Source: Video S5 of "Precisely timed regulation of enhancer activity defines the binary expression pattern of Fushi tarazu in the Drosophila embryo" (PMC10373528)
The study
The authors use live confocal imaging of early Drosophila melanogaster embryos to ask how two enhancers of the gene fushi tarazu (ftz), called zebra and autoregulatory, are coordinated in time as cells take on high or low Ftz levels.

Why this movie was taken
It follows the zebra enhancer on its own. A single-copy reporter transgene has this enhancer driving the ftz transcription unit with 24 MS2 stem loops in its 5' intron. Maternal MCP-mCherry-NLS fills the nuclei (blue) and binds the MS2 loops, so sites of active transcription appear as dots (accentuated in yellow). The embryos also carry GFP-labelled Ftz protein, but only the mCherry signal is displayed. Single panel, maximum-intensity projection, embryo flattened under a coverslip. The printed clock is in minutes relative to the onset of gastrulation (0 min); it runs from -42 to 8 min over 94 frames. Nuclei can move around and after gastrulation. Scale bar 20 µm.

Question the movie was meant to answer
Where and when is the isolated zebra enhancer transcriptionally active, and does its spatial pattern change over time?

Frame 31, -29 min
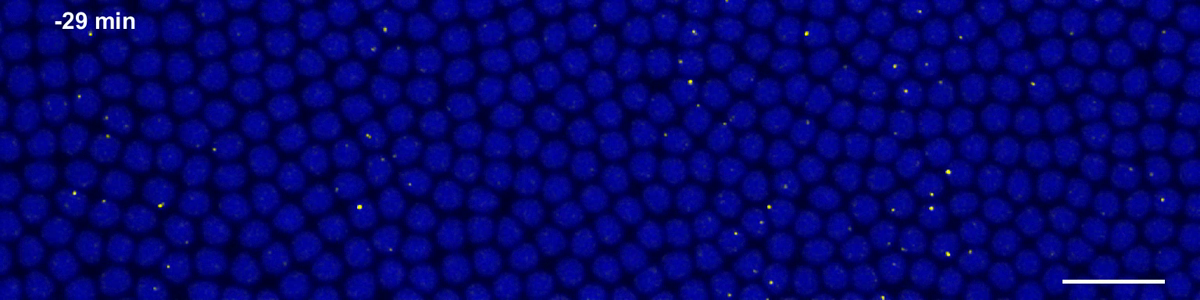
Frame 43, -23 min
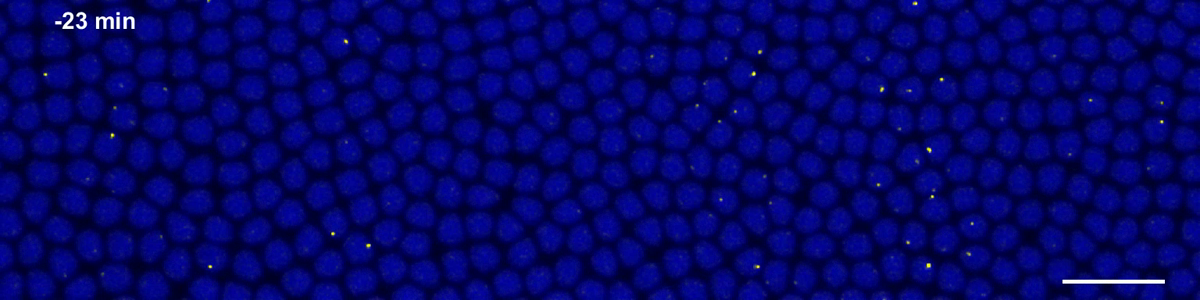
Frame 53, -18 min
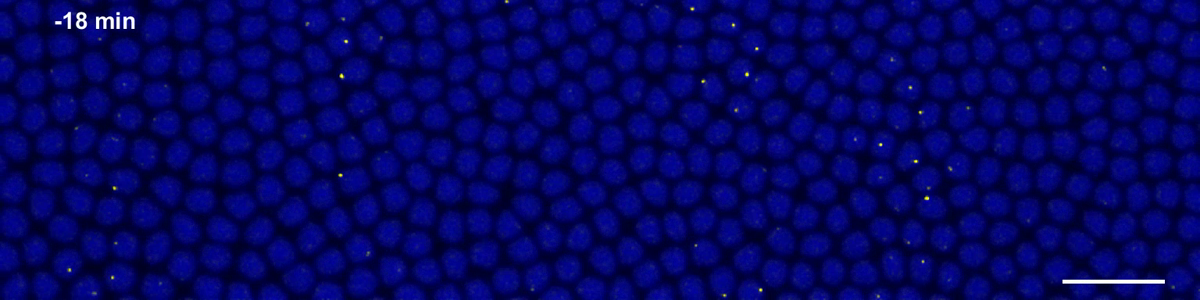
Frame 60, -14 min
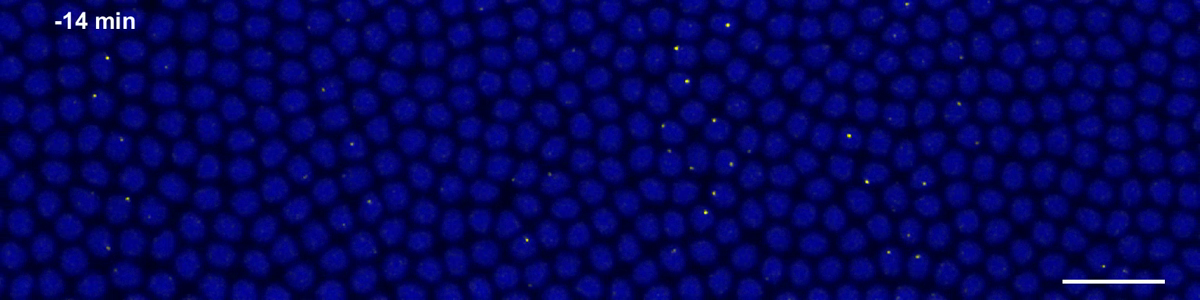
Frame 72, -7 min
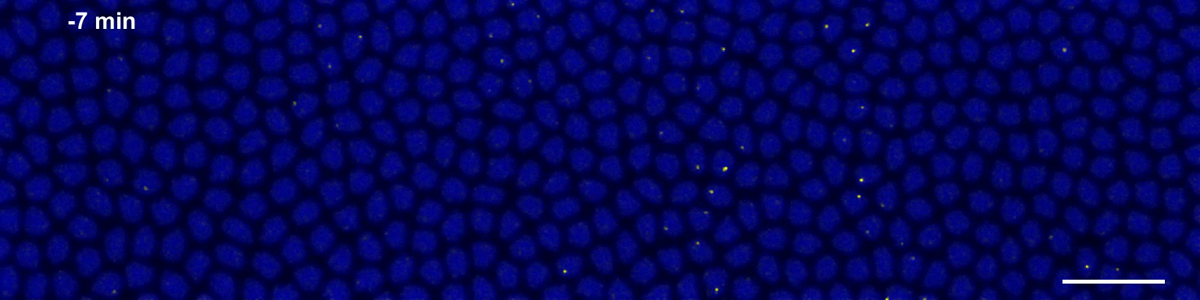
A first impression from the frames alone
One stripe is delayed, then becomes one of the stronger stripes while most others weaken. Seen: the gap is almost silent from about frames 30 to 48, gains isolated bursts, then forms a file about one repeat from its neighbour by frames 75-84. Established: ftz stripes do not all arise simultaneously, and some depend more on the seven-stripe zebra element than on stripe-specific elements. Inference: this position may receive different repressors or a late activator. Its opposite time course shows that the decline elsewhere is not a uniform loss of zebra competence. Its identity is unknown because Ftz is not displayed.

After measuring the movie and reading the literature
Stripe 3 shuts off, then switches back on
In one fly embryo carrying a reporter built around the zebra control element of the ftz gene, the nuclei of one stripe, probably stripe 3, were mostly active at first, fell silent for about ten minutes and came back on, a course that the source paper already plots in a supplementary figure.

Two tests come first because they are missing or negative. The Ftz channel that would number the stripes is not shown, and the one other zebra movie does not show this stripe rising in absolute terms: it nearly vanishes, then stays at about two spots per frame while the gaps beside it empty.

In the movie given, the reader's gap is real. The third of six files averages 26 spots per frame at the start, at most 0.8 in frames 31-48, and six in frames 75-84, while its neighbours decline. Higher thresholds agree; the most permissive one nearly hides it.

The stripe is not simply delayed. Of 12 tracked nuclei active late, 12 were active in frames 1-20 and none in frames 31-48. The silence held in all 18 tracking settings, from 0 of 9 to 0 of 24; early activity weakened under looser ones, for instance to 17 of 22. File 2 dips as well, to 2 of 11, so this is not unique. Nor does the file become truly strong: it ranks third of six because others weakened.

It is probably stripe 3. The whole-embryo movie shows seven stripes with the third and sixth weakest, and the paper's plots agree. Figure S4K gives stripe 3 posterior-boundary nuclei an active fraction that falls from about 0.5 to near zero around -25 min and returns to about 0.18 near -11, from up to six embryos. Stripe 5 stays at about 0.3-0.5 until late; stripe 4 has no silent phase. Endogenous ftz in stripe 3 dips and recovers too, around -30 min. The passages read do not comment on the zebra stripe 3 course, but it is plotted. Graham and colleagues saw its fixed-tissue counterpart, stripe 3 'emerging' when 4 and 5 were clear.

The reader's logic, that decline elsewhere is not a uniform loss of competence, is supported for this embryo. Cause is untested. Relief from a repressor is favoured only mildly over a late activator. Early Hairy in this region is Clark's published point, not something measured here. The construct also matters: by Figure S1A it lacks the 3+6+7 element and overlaps part of the 1+5 element, which fits weak files 3 and 6.

What is left is small: in one embryo, single nuclei, not just their average, go on, off and on. Imaging Hairy with this reporter, or removing it, would test why.

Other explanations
Identity. Stripe 4, about 5%: for, endogenous stripe 4 appears last and has no known stripe-specific element; against, the paper's stripe 4 zebra fraction starts near 0.6, stays about 0.4 and ends near 0.27, never near zero. Any other number or a reversed view, about 3%. 
Cause. Late activator instead of lost repressor, about 35%: for, not excluded by any measurement, and early and late activators may differ; against, earlier activity in the same nuclei shows only that one activator was once there. Both or something else, about 15%. 
Artefact or migration from a neighbour, about 2%: against, nuclei remain visible, median drift near file 3 is about -2 to -10 px against about 180 px spacing, late nuclei trace back to silent ones in all 18 settings, and S4K averages several embryos. For: incomplete tracks, and weak contrast at threshold 30.

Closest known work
Nearest: PMC10373528, the source (opened): Figure S4K plots the same fall and rise for stripe 3; differs only in being an average. PMC8527495 (Graham 2021; opened): fixed zebra reporters at mid-blastoderm, stripe 7 strongest, 6 barely detectable, 5 and 4 clear, 3 'emerging', 2 well resolved; same late stripe 3, no time course in one embryo, and stripe 1 not yet detectable, unlike here. PMC5633203 (Clark 2017; opened): early Hairy in the stripe 3 region; no zebra imaging. PMC12752513 (opened): endogenous stripe 3 and 4 weak until late. PMC5035143 (opened): late stripe 4 from zebra, a different stripe. Left as new: only that single tracked nuclei, not just the average, go on, off and on, in one embryo.

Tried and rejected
Checked and rejected: lost focus, drift, repeated frames. Failed runs: first tracking script crashed, second printed nothing. Against the reading: threshold 30 nearly removes the contrast; Video S4 shows no absolute rise, wide window 2.3, 3.0, 3.0, 2.7, 2.6 and narrow 1.7, 2.7, 2.3, 1.7, 2.0 per frame over frames 13-29; file 2 nuclei also dip; looser tracking lowers early activity to 17 of 22 or 11 of 15; stripe 1 differs from Graham. Stripe 4 identity rejected on Figure 3C.

